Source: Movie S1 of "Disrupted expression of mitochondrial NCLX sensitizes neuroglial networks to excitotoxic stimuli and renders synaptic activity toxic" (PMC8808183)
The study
The authors use viruses carrying short hairpin RNA to lower NCLX in mouse primary hippocampal cultures, and test mitochondrial function and cell survival under excitotoxic stimulation and synaptic activity.

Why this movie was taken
It shows the control condition, a culture infected with a virus carrying a non-targeting shRNA (shCTRL). Cells are loaded with rhodamine 123 (Rh123), a dye that accumulates in polarised mitochondria and is self-quenched there; when mitochondrial membrane potential is lost, dye enters the cytosol and nucleus and fluorescence there rises. The authors measured nuclei. The single panel is in false colour, apparently dark blue (low) through green and yellow to white (high). Gabazine (5 µM, a GABA-A receptor blocker used to evoke action potential bursts), then FCCP (5 µM, a mitochondrial uncoupler used as the reference for maximum signal), are applied at the times labelled. Widefield, 20× objective, room temperature. The clock runs from 00:00 to 23:30, apparently min:s. Scale bar 20 µm.

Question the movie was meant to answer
Does Rh123 fluorescence change in these control cells during gabazine, and how does it compare with the signal in FCCP?

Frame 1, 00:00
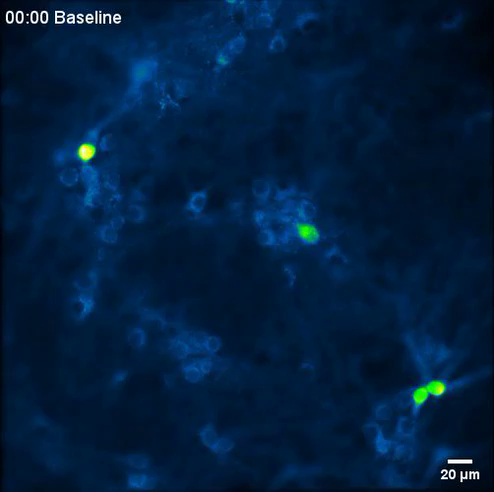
This is a mouse hippocampal culture of neurons and glia that make their ATP largely from the proton gradient across the inner mitochondrial membrane. That same voltage pulls calcium into the matrix through the uniporter, and NCLX returns it to the cytosol in exchange for sodium. The non-targeting shRNA should leave NCLX at its normal level here. Gabazine will block GABA-A inhibition, so recurrent excitation should produce action potential bursts, calcium entry and a higher ATP demand from ion pumping. The test is whether mitochondria keep their potential under that load. FCCP will then carry protons across the membrane and collapse it, setting the maximum Rh123 signal.

At rest, most cells hold their mitochondria polarised: the somata, clustered in small groups, show dim perinuclear rings around darker nuclei, as expected if Rh123 is concentrated and quenched in mitochondria, with little free in the nucleoplasm. Four rounded cell bodies are already far brighter, filled throughout with no dark nucleus. They have probably lost mitochondrial potential or are dying, although unusually heavy dye loading could look similar, and they say little about the response of the healthy majority. Widefield blur from cells and processes above and below adds to the faint haze, so small nuclear changes will need measurement.

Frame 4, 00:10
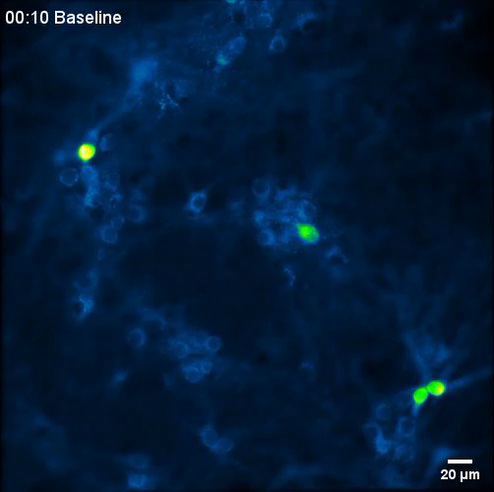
The resting cells hold their mitochondrial potential steady over these ten seconds of baseline: respiratory-chain proton pumping is presumably matching proton re-entry through ATP synthase and leak. The perinuclear rings keep their dim Rh123 signal and the nuclei inside them stay dark, so there is no visible sign of dye leaving the mitochondria before gabazine. Any spontaneous firing in this interval was too little, or too brief, to shift the dye visibly.

The four bright cell bodies also keep their shape and brightness. They are therefore not being caught in the middle of a rapid depolarisation; whatever made them bright happened before recording. Their steadiness does not separate earlier loss of potential from heavy dye loading. FCCP may help, since a cell that has already lost its potential should have little further dye to release. Ten seconds is too short to exclude slow drift.

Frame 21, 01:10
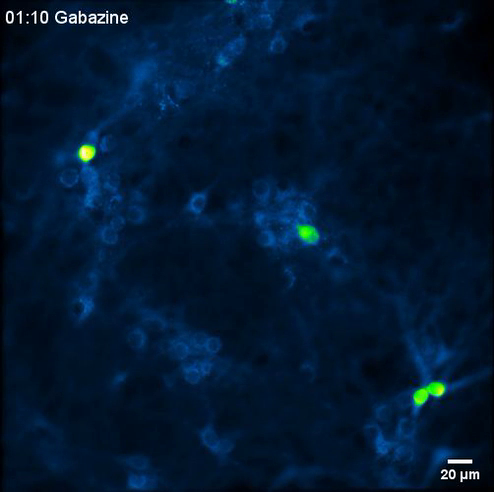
The healthy majority keep their mitochondria polarised through the rest of the baseline and into the first moments of gabazine, which is labelled from 01:02. The perinuclear rings remain dim around dark nuclei, with no rise in nuclear Rh123. Since the start the signal has in fact drifted down, by about a fifth in the rings and rather more in cell-free gaps. A change shared with empty areas is more likely fading haze, bleaching or a focus shift than mitochondria gaining potential.

Blocking GABA-A receptors removes fast inhibition, and gabazine at this dose evokes synchronous, oscillating calcium transients in other primary hippocampal cultures (PMC10669355). Rh123 does not report firing itself, so the drug may not yet have mixed fully, bursting may not have begun, or respiration may be absorbing the first calcium and ATP load. At most 12 seconds of gabazine cannot separate these.

Three of the four bright cells are nearly unchanged; one of the pair varies by more than a tenth, so its dye signal may not be fixed.

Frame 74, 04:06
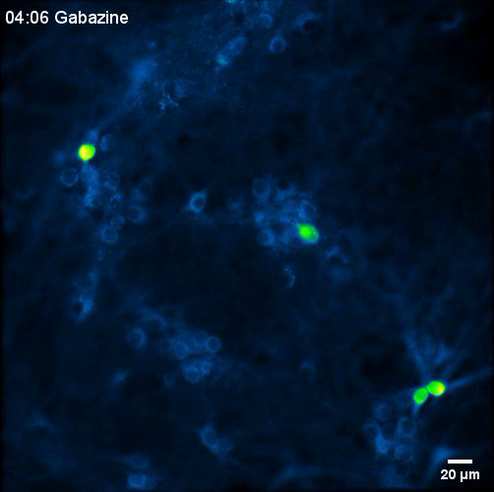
The healthy cells still hold their mitochondrial potential after about three minutes of gabazine. Perinuclear Rh123 rings stay dim around dark nuclei in every cluster, with no visible build-up of dye in the nucleoplasm. Incomplete drug mixing is now a less likely reason for the lack of response. If the network is bursting, which this dye cannot show, respiration is probably keeping pace: calcium entering the matrix can stimulate dehydrogenases and proton pumping, while NCLX exports that calcium before it accumulates. Weak bursting, or a depolarisation too small or brief to see by eye, would look the same, so this does not yet demonstrate a role for NCLX.

Two of the bright cells are losing signal. The single bright cell is about a tenth dimmer than at 01:10, and one of the pair has fallen by more than a quarter while its partner has not. Such independent changes are not a shift in illumination. Re-quenching in mitochondria that regain some potential, dye leaving the cell, or movement of a rounded cell could each cause them. No further cell has joined the bright four.

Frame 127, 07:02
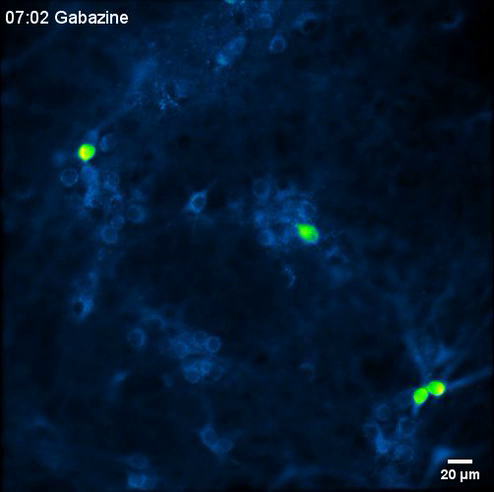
The healthy cells continue to hold their mitochondrial potential after about six minutes of gabazine. Perinuclear Rh123 rings stay dim around dark nuclei in every cluster, and no cell fills with released dye. Over this longer exposure, a slow build-up of matrix calcium ending in a large depolarisation had more time to appear. In other neuronal cultures, strong glutamate exposure causes a delayed calcium rise with abrupt mitochondrial depolarisation (PMC9313431), but nothing like it is visible here. If the network is bursting, these mitochondria are probably clearing calcium between bursts, with NCLX exporting it, and respiration is meeting the added ATP demand. Bursting remains unconfirmed.

The main change is in a cell that started bright. One of the pair fades to a low near 05:00, about 40% below its level at 01:10, with its rim brighter than its centre, and has regained most of that signal by 07:02. Its partner hardly changes. Recovery within two minutes is hard to explain by simple dye loss; partial re-quenching as mitochondria repolarise, then renewed release, would fit, though movement of the soma could contribute. This bright cell is therefore probably not simply dead or fully depolarised.

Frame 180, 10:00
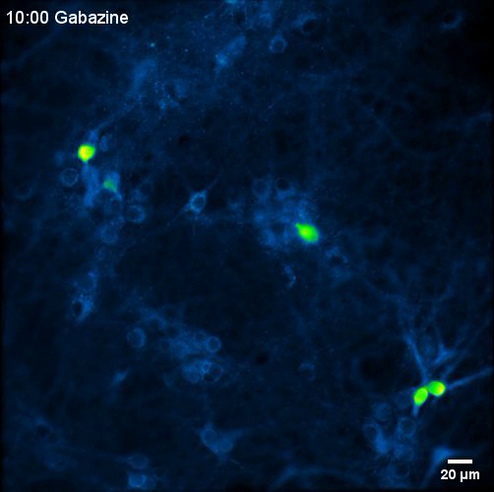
One cell in the cluster beside the single bright cell, polarised until now, is probably losing its mitochondrial potential after about nine minutes of gabazine. At 07:02 it was a dim ring like its neighbours. Its Rh123 signal begins to creep up around 08:30 and climbs most steeply near 09:45, so that by 10:00 a bright patch lies where the darker centre had been. A rise over a minute or more in one soma fits quenched dye escaping into the cytosol and probably the nucleus. Delayed calcium overload under bursting could cause this, but so could spontaneous failure of an already weak cell. One cell cannot decide between them, and whether it is a neuron or glial cell is not clear.

Its immediate neighbours and the other clusters keep dim rings around dark nuclei, so the collapse has not spread and most mitochondria still appear to meet the load. The bright cell beside the mid-field group has crept up by about a tenth, and the other bright cells fluctuate. Processes look sharper across the culture, which fits a focus change shortly after 07:02 rather than a response.

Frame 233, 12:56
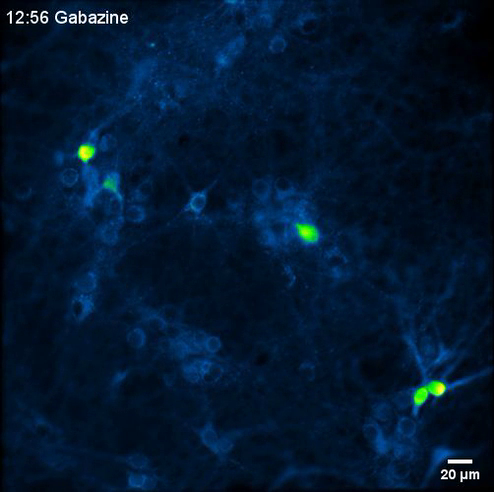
The responding cell beside the single bright cell goes through a transient rise rather than a steady climb to a plateau. Its Rh123 signal spreads from the soma into short processes arching around a neighbouring soma, peaks near 11:30, then fades in both by 12:56 without returning to its earlier dim state. The spread fits released dye diffusing through the cytosol, or mitochondria in the processes depolarising too. The fading could mean partial recovery of potential, with dye being taken up and quenched again, or loss of free dye across the plasma membrane. Recovery would imply that calcium export and proton pumping are catching up, but intensity alone cannot tell these apart, so my earlier word "collapse" was too firm.

Nearly twelve minutes into gabazine, the other healthy cells keep dim rings around dark nuclei, even those touching the responding cell. Any load from bursting is therefore not causing a visible, widespread depolarisation. Among the four originally bright cells, one of the pair swings by as much as the responder's fade, independently of its partner, so partial rises and falls of this size are not confined to the responder.

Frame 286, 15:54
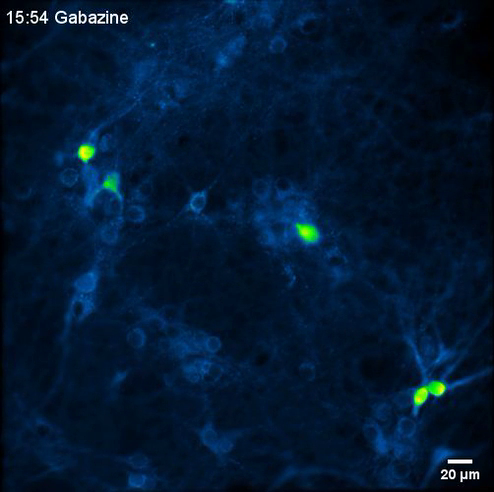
A second cell now appears to be losing mitochondrial potential, while the first responder goes through another cycle. In the pair of somata farther along the cluster from the single bright cell, one soma begins to brighten around 14:24. By 15:54 its dark nucleus has filled in, and a long process leading from the pair has become visible, as expected if Rh123 is escaping into the cytosol and nucleus. Its neighbour keeps a dark centre, so a focus shift is unlikely. The rise is still modest, suggesting partial depolarisation or a small dye store.

The first responder fades until about 13:26, brightens again to near 14:54, then eases slightly. A second rise needs dye still held in mitochondria, which favours partial repolarisation and re-quenching over simple dye loss, although separate groups of mitochondria could be depolarising in turn. Repeated calcium loads from bursting could drive such cycles.

Most other cells still keep dark nuclei, so after nearly fifteen minutes of gabazine, visible depolarisation remains confined to a few cells.

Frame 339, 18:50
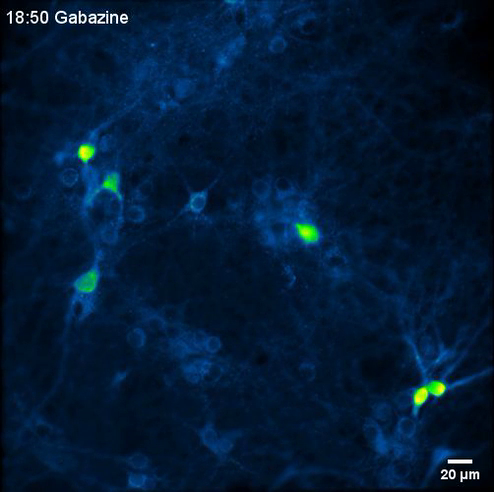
The second responder now goes through a much larger loss of mitochondrial potential. Its Rh123 signal holds at a low shoulder until about 16:24, climbs most steeply between 16:54 and 17:50, then slows toward 18:50, with soma and nuclear region both filled to roughly four-fifths of the first responder's level. The small dye store I offered for its modest early rise is therefore wrong: the first step was partial depolarisation. Free dye should cross a soma within seconds, so a rise lasting over a minute probably reflects mitochondria failing progressively or one after another. Calcium accumulating faster than NCLX exports it could produce this, but calcium is not measured here.

The adjoining soma keeps its dark nucleus, so sharing a cluster and the same drug is not enough to trigger the failure. The first responder stays elevated with only small fluctuations and no full recovery.

The solitary cell between clusters may be starting a much milder response: its nucleus brightens by about a quarter between 16:00 and 18:00, while other nuclei and the background stay flat. That would fit slight depolarisation with a little dye released. Elsewhere rings remain dim around dark nuclei after almost eighteen minutes of gabazine.

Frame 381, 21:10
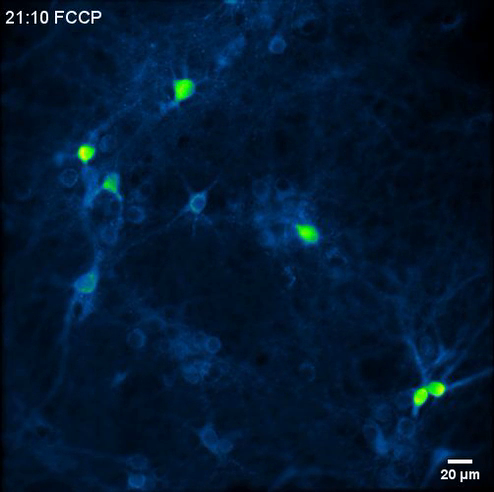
A third cell loses mitochondrial potential late in gabazine, and faster than the second. This soma, farther along the process tract beyond the single bright cell, brightens only slightly between about 19:00 and 20:15. Its Rh123 signal then climbs steeply from about 20:20, fills the soma by 20:46, and is still rising at 21:06, with several short processes now picked out. FCCP is labelled only from 21:06, so it cannot have started this rise. A slow lead-in followed by a rise of under a minute suggests that most of the cell's mitochondria depolarised nearly together, perhaps after passing a calcium or energy limit.

The second responder fades slowly from about 18:50, by roughly a sixth before FCCP. Re-quenching in repolarising mitochondria or dye leaving the cell would each explain this, so "failing" in my last note implied more permanence than is shown. The first responder changes little, and the solitary cell's small nuclear rise persists.

At 21:10 the whole field, empty areas included, dips by about a tenth, which fits a focus disturbance as drug is added rather than recovered potential. At most six seconds into FCCP, the other rings still surround dark nuclei, so this is not yet a maximum reference.

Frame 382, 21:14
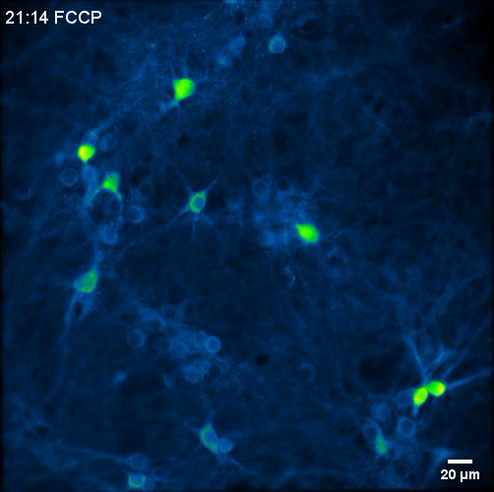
FCCP now begins to collapse mitochondrial potential across the culture, as protons re-enter the matrix faster than the respiratory chain can pump them out. Within four seconds Rh123 rises in the solitary cell, the lower pair, a cell near the paired bright cells and, more weakly, many others and the surrounding processes. This near-synchronous release contrasts with the isolated, minute-scale events in gabazine, and shows that many quiet cells had kept polarised, dye-filled mitochondria.

The signal is strongest around the nucleus, most clearly in the solitary cell, whose nucleus lags. Dye is probably leaving perinuclear mitochondria and has not yet equilibrated with the nucleoplasm, so nuclear signal is not yet at its maximum.

The first two responders brighten too, but so far this little more than reverses the brief field-wide dip at 21:10, so it does not yet show whether they still hold quenched dye. The four originally bright cells barely change, which may mean little quenched dye is left or that FCCP has not fully reached them.

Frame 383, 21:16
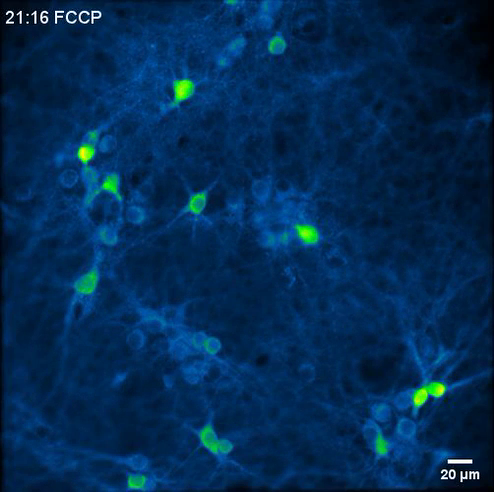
FCCP's collapse of mitochondrial potential deepens over these two seconds and reaches cells that had barely responded. Perinuclear Rh123 rises in the two round somata of the central lower cluster, in cells beside the bright cell at mid-field and in small cells along the first responder's cluster. In several round cells the signal forms a one-sided crescent, probably where most of their mitochondria sit.

Released dye is also reaching nuclei: the cell at the lower edge and the larger soma of the lower pair are now nearly filled, while the solitary cell's nucleus brightens but still trails its rim. Such quick filling supports the view that the minute-long rises in gabazine were set by gradual depolarisation, not dye diffusion.

The second responder brightens further, so it still held quenched dye. Other rings, including the soma adjoining it, keep dark nuclei; slower FCCP entry or a smaller dye store could explain this, and the maximum has not been reached.

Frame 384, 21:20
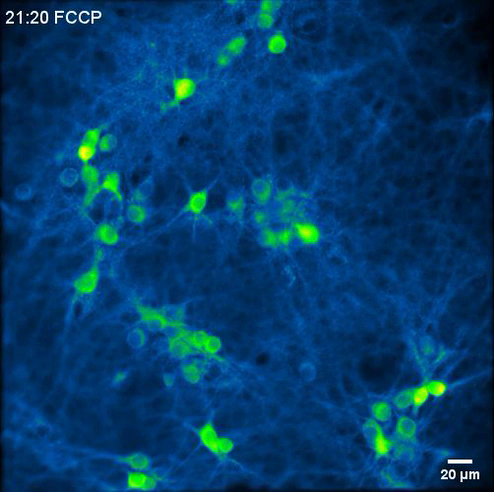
FCCP has now collapsed mitochondrial potential in most of the culture. Cells that lagged at 21:16 release their quenched Rh123 within four seconds: the group beside the mid-field bright cell, most of the central lower cluster, the first responder's neighbours and the cells around the bright pair. Their late but abrupt rise suggests that slower FCCP action, rather than a small dye store, delayed many of them.

Dye is also equilibrating into nuclei. The solitary cell's nucleus has nearly caught up with its rim and both somata of the lower pair are filled, while a few round cells still show a crescent or ring. The neurite mesh brightens too, probably from mitochondria in processes.

The first responder gains about a fifth in these four seconds, less than the newly depolarised cells whose level it now matches. It had probably released part of its dye in gabazine, but it still holds quenched dye and so kept some potential. The second responder gains more. The soma beneath the arching processes and a few isolated rings remain dim, so the culture-wide maximum is still ahead.

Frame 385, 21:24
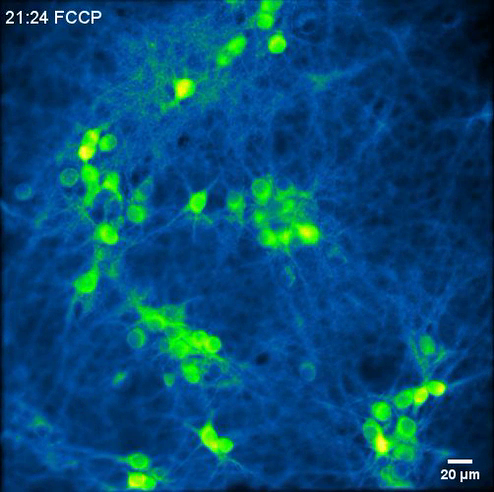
Mitochondrial potential is now being lost in nearly every visible cell, and dye release overlaps with equilibration into nuclei. In the solitary cell, Rh123 in the nucleus has caught up with the rim, ending the resting pattern, as expected for free dye in a compartment without mitochondria. Nuclei also fill through much of the central lower cluster, the mid-field group and the cells around the bright pair, while the lower pair, filled earlier, gains less.

FCCP's effect also spreads to thinner structures. A fine, granular mesh brightens around the process-bearing soma beyond the first responder's cluster, and faint flat patches appear elsewhere. These are probably neurites or underlying glia releasing dye, though Rh123 cannot identify the cell type.

Several isolated rings are rising but keep darker nuclei. The soma beneath the first responder's arching processes is still dim but has more than doubled since 21:10, partly perhaps from blur around it. It is responding late, so it is too early to call it poorly loaded.

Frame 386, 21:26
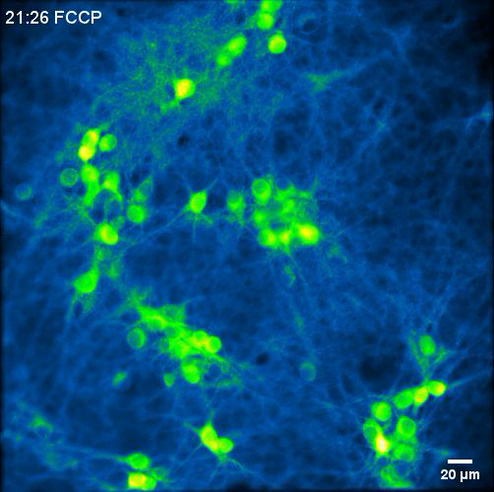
FCCP-treated cells are still releasing dye in both somata and fine structures. Over these two seconds Rh123 rises by about 15% in the mid-field group and in the paired somata nearest the process-bearing soma, and by a similar fraction in the granular mesh around that soma, where the signal also extends outward toward the first responder's cluster. The mesh is probably fine neurites or the flat processes of underlying glia, whose mitochondria depolarise alongside those of many somata. Dye spreading within those processes could add to the advance, and the frames do not separate the two.

The solitary cell and lower pair, which responded first, gain only about 4–7%. Their release is slowing, but they are still brightening, and two seconds is too short to call a plateau. A few round cells keep a brighter rim or crescent, so dye has not yet evened out inside them. The isolated rings and the soma beneath the arching processes are weaker but climbing at a similar pace to the rest.

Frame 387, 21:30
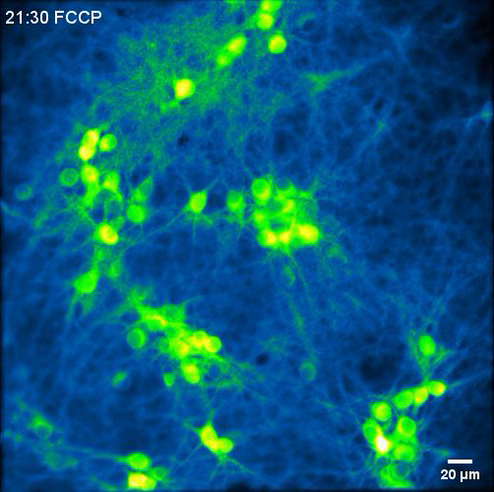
FCCP is still releasing Rh123, in thin processes and in somata. The granular mesh around the process-bearing soma brightens by nearly a fifth and becomes more continuous toward the first responder's cluster, and a long, fine process leading away from the mid-field group also stands out more. Small mitochondria in neurites or flat glial processes are probably still losing potential, with free dye spreading along them.

The mid-field group gains about a quarter in four seconds, and the central lower cluster and the first responder's cluster also brighten, while the process-bearing soma fills more evenly. The solitary cell and lower pair, which responded first, gain only 8–10%: they are nearer their limit but not yet at it. Slow dye release, continuing uncoupling or equilibration into nuclei could each explain the continuing gains.

The isolated rings remain weaker than the clusters. The soma beneath the arching processes also gains about a quarter and now shows a ring around a darker centre, so it is a late responder rather than an unresponsive cell.

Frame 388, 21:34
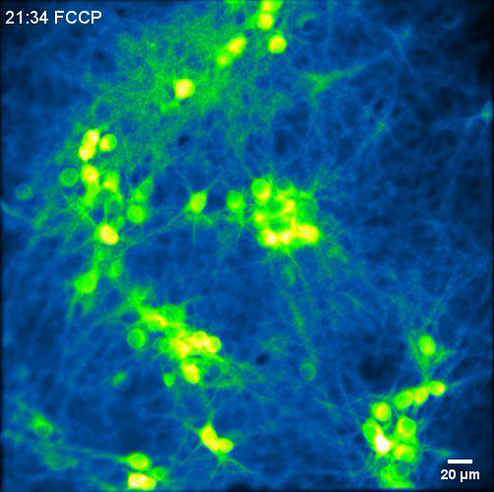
The FCCP response is slowing overall, but cells are still adding free Rh123: mitochondrial potential has probably collapsed in most of them while dye continues to leave the matrix and unquench. The clearest gains, about 10–17% in four seconds, are in the mid-field group and the paired somata at the end of the first responder's cluster nearest the mesh. The mesh around the process-bearing soma brightens by about a tenth and looks smoother, as expected if dye is still leaving mitochondria in fine processes and spreading through them. The solitary cell and lower pair gain 6–8%, so even the earliest responders are not yet a maximum reference.

The round cell by the paired somata and the one at the edge of the mid-field group keep a brighter crescent while gaining signal. Because free dye should cross a soma within seconds, slow diffusion alone is an unlikely cause; continued release, dye bound to mitochondrial membranes or thicker cytoplasm there are possible. The soma beneath the arching processes keeps climbing steeply from behind, and the isolated rings rise but stay weaker than the clusters.

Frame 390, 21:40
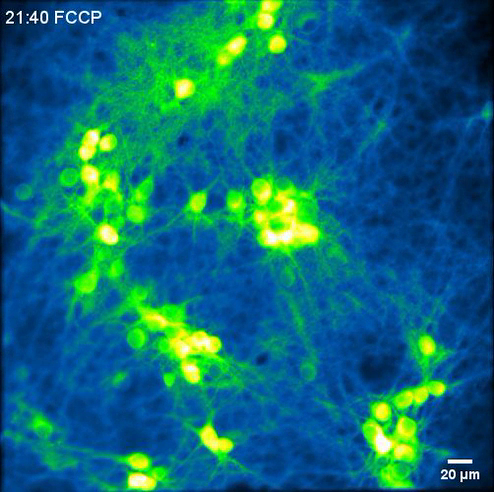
FCCP-treated mitochondria are still adding free Rh123 to most cells, so the culture has not reached a common maximum. Over these six seconds the mid-field group brightens by almost a fifth, as the paired somata nearest the mesh also climb. The mesh around the process-bearing soma gains about a tenth, suggesting that fine neurites or flat glial processes are still releasing dye. The lower pair gains nearly a tenth, and only the solitary cell, at about 4%, is close to level. Cells are therefore reaching their plateaus at different times, probably because they differ in FCCP entry, dye load or mitochondrial distribution.

In the round cell beside the paired somata, the bright crescent broadens across more of the soma. That favours continued release and mixing of dye, and weakens thicker cytoplasm as the sole explanation. The mid-field somata now approach the top of the display range, and blur from packed neighbours adds to them, so further nuclear gains there will be hard to judge by eye. The soma beneath the arching processes gains another sixth, while the isolated rings rise more slowly and remain weak.

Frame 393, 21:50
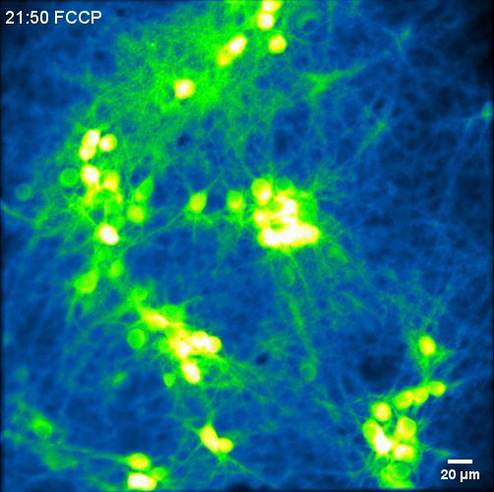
FCCP-treated cells are still adding free Rh123, but slowly: these ten seconds bring smaller gains than the first few seconds of collapse, and averaged over the field about nine-tenths of the rise is complete. With the potential probably already lost, the remaining rise likely reflects the last dye leaving the matrix and unquenching. The mid-field somata gain most, and their lower row now merges at the top of the display range. The process-bearing soma, the paired somata nearest the mesh, parts of the central lower cluster and the mesh itself brighten by about a tenth, so release in fine processes has not quite ended.

The round cell beside the paired somata fills further, again favouring continued release, although one side stays slightly dimmer. The solitary cell and lower pair gain only 4–6% and do not fade, so dye loss across the plasma membrane is not visibly outrunning release. The soma beneath the arching processes gains more than a quarter and fills in, showing that it was late rather than empty, though blur from its neighbours adds to it. The isolated rings rose in step with the rest yet remain weak, which makes low dye loading more likely than slow FCCP entry.

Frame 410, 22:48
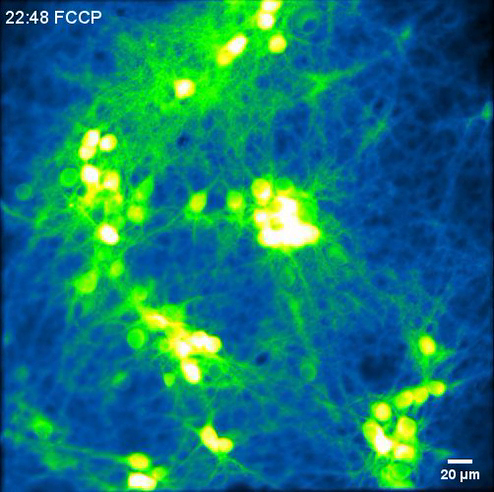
Most cells have reached a near-plateau under FCCP: with mitochondrial potential already collapsed, little quenched Rh123 probably remains to be released. The solitary cell, the lower pair, most of the central lower cluster and the mesh gain only a few per cent in almost a minute. Their steadiness, with no visible fading, means dye leakage across the plasma membrane is slow or balanced by residual release, making them usable as a maximum reference.

The mid-field group and the first responder rise somewhat more, by up to a tenth, mostly in the first 15–20 seconds. The mid-field somata merge at the top of the display range, so slow late release, dye equilibration and blur between packed cells cannot be separated there.

The soma beneath the first responder's arching processes levels off only modestly below the solitary cell, so its dim start under FCCP reflected a delay more than low loading. The isolated rings stay at about half to two-thirds of the solitary cell's level, which still fits low loading. Against this plateau, most cells' gabazine signal was negligible, while the three responders had released roughly a third to a half of their dye.

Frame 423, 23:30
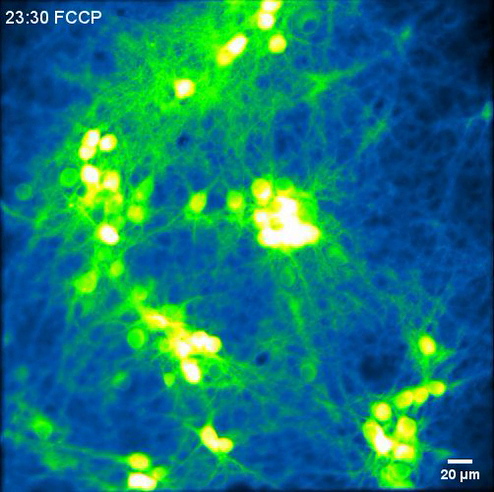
The culture stays at its FCCP plateau over these final 42 seconds: mitochondrial potential is gone, and Rh123 is close to balance between matrix, cytosol and nuclei. The solitary cell, the lower pair, the central lower cluster and the neurite mesh change by no more than about 2%, with no fading to suggest dye leaking from the cells. The mid-field somata have also stopped gaining visibly, although at the top of the display range a small rise would be hidden. The isolated rings remain weak about two minutes into the collapse, which makes low dye loading more likely than delayed release.

Against this maximum, most control cells showed no measurable Rh123 rise during about twenty minutes of gabazine, typically under 1% of their FCCP rise, so they probably kept their potential. Three depolarised clearly, reaching about a third to a half of their own FCCP rise, with the first two fluctuating, and the solitary cell showed a rise of only about 5–8%. NCLX export probably helps hold matrix calcium down, but without calcium or firing records, or the NCLX knockdown, this movie cannot show it.

